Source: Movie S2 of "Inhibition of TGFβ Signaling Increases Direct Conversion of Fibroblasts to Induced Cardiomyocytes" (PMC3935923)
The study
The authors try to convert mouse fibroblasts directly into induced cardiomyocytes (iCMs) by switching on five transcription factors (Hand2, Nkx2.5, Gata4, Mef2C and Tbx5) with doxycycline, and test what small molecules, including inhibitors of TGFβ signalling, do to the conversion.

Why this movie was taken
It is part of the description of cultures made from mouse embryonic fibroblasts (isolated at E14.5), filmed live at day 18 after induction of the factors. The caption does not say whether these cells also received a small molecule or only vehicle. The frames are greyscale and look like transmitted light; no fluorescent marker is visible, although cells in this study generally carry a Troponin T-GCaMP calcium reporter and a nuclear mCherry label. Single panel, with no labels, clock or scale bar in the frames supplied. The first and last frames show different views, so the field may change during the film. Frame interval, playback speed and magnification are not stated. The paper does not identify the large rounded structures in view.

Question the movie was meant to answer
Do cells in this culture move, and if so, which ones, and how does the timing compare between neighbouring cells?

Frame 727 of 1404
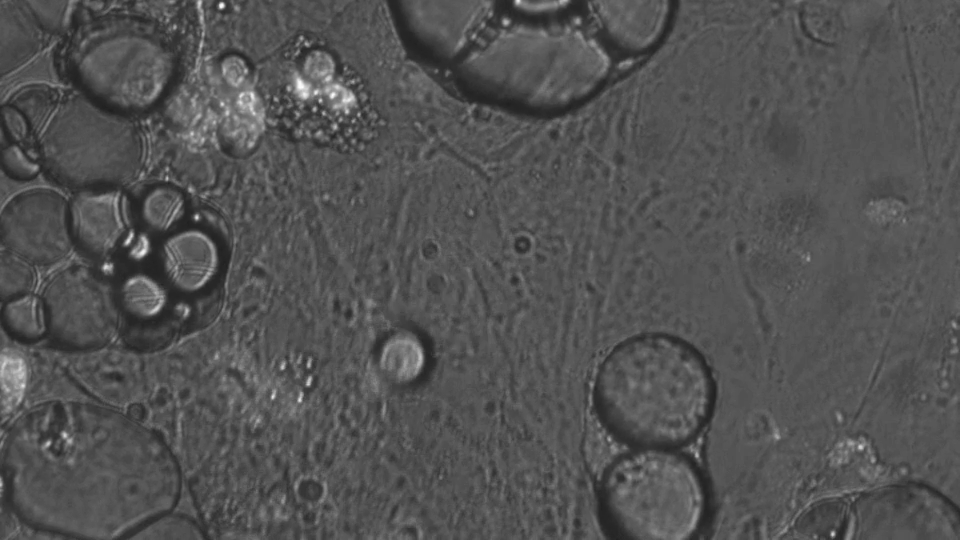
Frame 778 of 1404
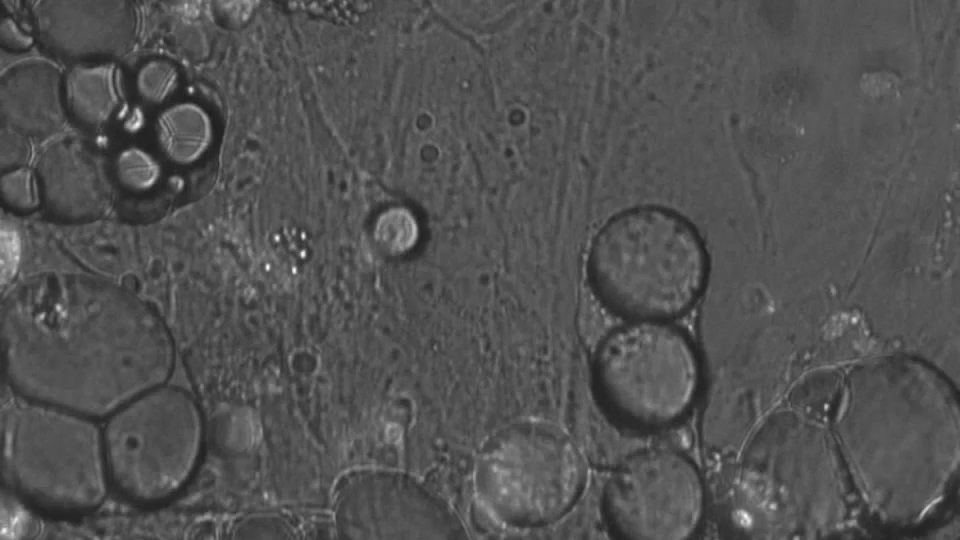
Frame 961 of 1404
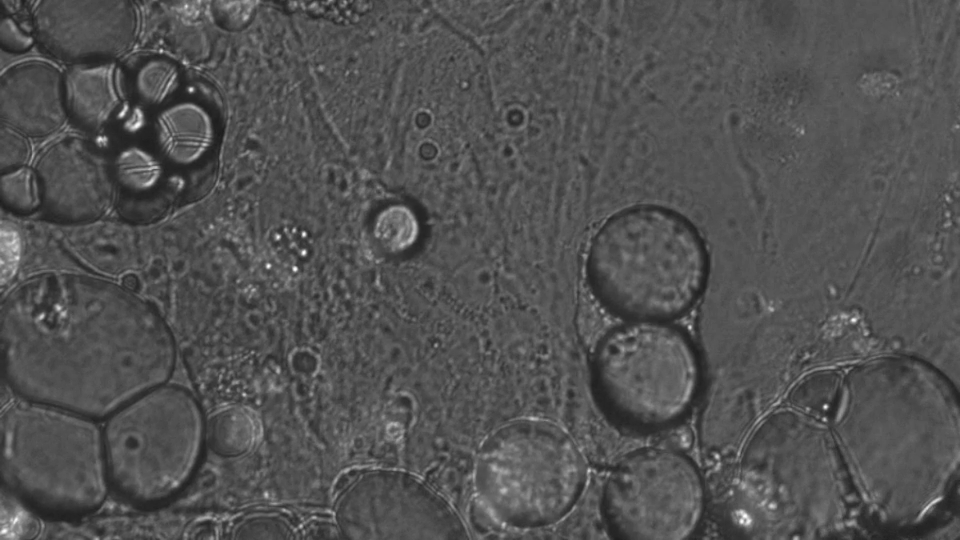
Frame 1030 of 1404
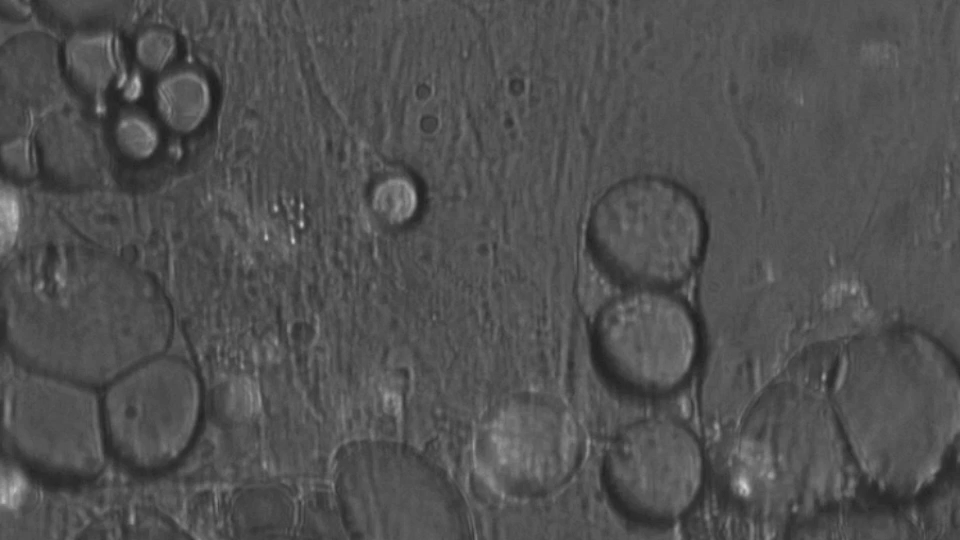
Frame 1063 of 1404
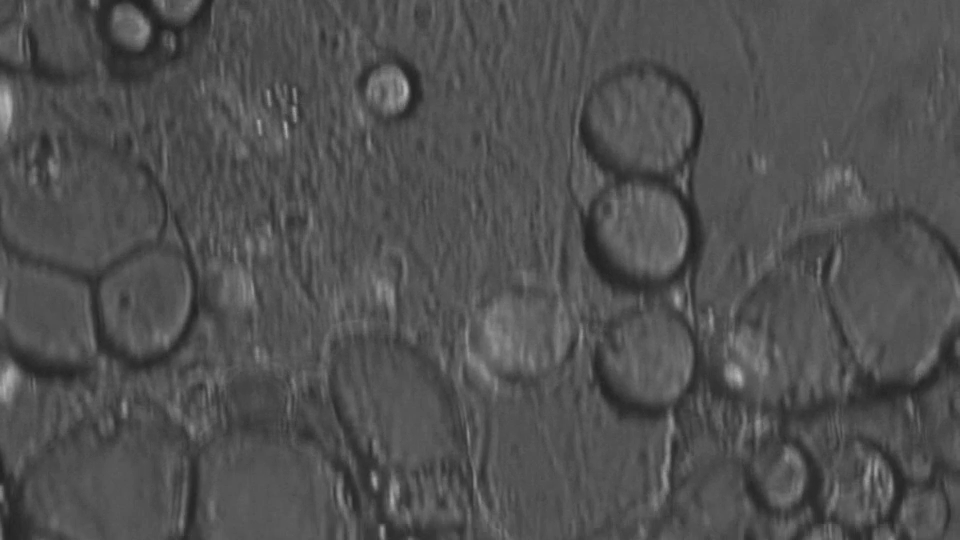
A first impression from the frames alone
Two beating rhythms in one mechanically continuous sheet, pulling on a shared load without locking. Seen: the first group often beats alone (895, 922, 1102, 1150), the second fires while the first is relaxed (1168), and the order near coincidence changes (823 and 940 second first, 1363 first first). The third sphere is tugged by both. Known: cultured cardiomyocytes in good electrical contact usually synchronise. Inference: converted cells are separated by poorly conducting cells or lack functional junctions between the groups, while matrix still passes on force.

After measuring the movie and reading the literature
Neighbouring converted heart-cell groups keep different beats
In one movie captioned as showing synchronous beating, two neighbouring patches of fibroblast-derived heart cells contract at different rates (27 versus 13 contractions over the same 800 frames), and both tug on the same droplet-like cell lying between them.

The tests that would fix the cause, calcium or voltage in both groups, connexin-43, dye transfer and pacing, cannot be run on this movie. What follows concerns motion in one pair of groups in one field.

Movie S2 shows fibroblast-derived heart cells at day 18 among large clear spheres. Its caption says groups beat synchronously. The first reader saw two rhythms, and that holds.

I tracked a round cell on the left sheet (G1) and the right edge of the partitioned body (G2), relative to a nearly still sphere, through frames 604-1402. The tracking method of the stationary segments passed a known-shift test. G1 contracted 27 times, every 29.4 frames on average. G2 contracted 13 times, irregularly, at 30 to 104 frames. Fourteen G1 beats had no accepted G2 partner; three lie in blurred pans. At the 11 clean ones G2 never pulled by more than 0.5 pixels, against 1.8-4.3 at its own 13 beats. G2 led in 7 of 13, five times by more than the timing error. One quoted frame, 1102, is wrong: G2 follows G1 there.

The shared load is seen in both segments fitted: the third sphere has near-equal weights (0.47 and 0.50; 0.38 and 0.34), while the round cell follows G1 and the body edge G2. 'One continuous sheet' goes too far: motion in the strip between is small, though it follows both groups slightly. G2's engine probably lies right of the body.

Separate activation with passive force transfer is the best account. Missing junctions are untested; connexin-43 has been seen between similar cells. Evidence also goes the other way: all 13 G2 beats fell within about 10 frames of a G1 beat, and steps correlate at 0.31-0.37. Lag tests gave p 0.03-0.05, phase tests 0.09-0.18. Weak coupling remains open; 1:1 locking does not.

The spheres are very likely adipocytes, reported in MEF cultures given TGFβ inhibitors.

In the calcium movies, S4 has neighbours with unrelated timing, S3 partly shared timing, and S1 full synchrony, possibly in one cell. None tests shared pulling.

I found no report of two rhythms in the text passages and Figs 1, S1 and S2; other figures stayed unopened. Imperfect synchrony through a fibroblast bridge is known (PMC3123623). What is new is the setting: reprogrammed groups sharing a load. Its main use is a correction to the caption.

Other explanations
1. Shared rhythm with intermittent block from G1 to G2 (about 0.12). For: 13 of 13 G2 beats near a G1 beat; some intervals near one, two or three G1 cycles. Against: G2 leads in 7 of 13 (5 by more than 6 frames); intervals 42, 48, 70, 104 are not clean multiples.
2. Weak two-way coupling, electrical through fibroblasts or mechanical (about 0.25, overlapping the main explanation). For: lag test p 0.03-0.05. Against: phase tests p 0.09-0.18; 13 events; coarse timing.
3. Shared activation every beat with weak local force in G2 (about 0.07). Against: 11 of 11 clean solo G1 beats show no G2 pull above 0.5 px. Calcium, the deciding test, could not be run, so a subthreshold contraction is not excluded.
4. Tracking, drift or repeated-frame artefact (about 0.03). Against: known-shift test, agreement with separately referenced stationary segments, R² 0.84-1.00. For: blur did create false G2 events, and the reference moves slightly with G1.
5. G2 is several cells, or cells outside view: unresolved; it would not remove the unequal counts.

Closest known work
Nearest, opened: PMC3123623. Two cardiomyocytes joined by a fibroblast synchronise, then lose and regain synchrony, which its authors did not see in directly joined cells. Same: beating units bridged by non-muscle cells with imperfect synchrony. Left as new here: the cells are reprogrammed, they are groups in a mixed culture, and both pull one fat-like cell; one field only.
Opened in passages: PMC4579788. MEF-derived iCMs with TGFβ inhibition; connexin-43 at iCM borders; no group-to-group timing in the passages read. It weighs against assuming iCMs lack junctions.
Not opened, abstract or opening only: PMC517946, independently beating rat myocytes making contact; PMC8178324, PMC5797104, PMC8313529, cluster rhythm, mechanical entrainment, mechanical cooperation; PMC5929561, action potentials through cardiac fibroblasts.

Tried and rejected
Phase correlation per box failed on a library option. A first gradient tracker failed its known-shift test. The first correlation map gave |r(G1,G2)| of 0.55-0.84 in four segments, which went against separation; its G2 tile probably mixed in passive G1 motion, and cleaner markers gave 0.31-0.37 (two segments). A first phase test included a blur event at 1045 and gave R 0.29, p 0.52; replaced by a check, whose phase tests are also not significant. Full-record tracking first failed before about 733 and after about 1237, redone in a check. A script for the other movies failed on array shape. Rate in beats per second was not calculated: capture and playback rates are unknown. No tests could be added after the first submission because the call budget was used up.

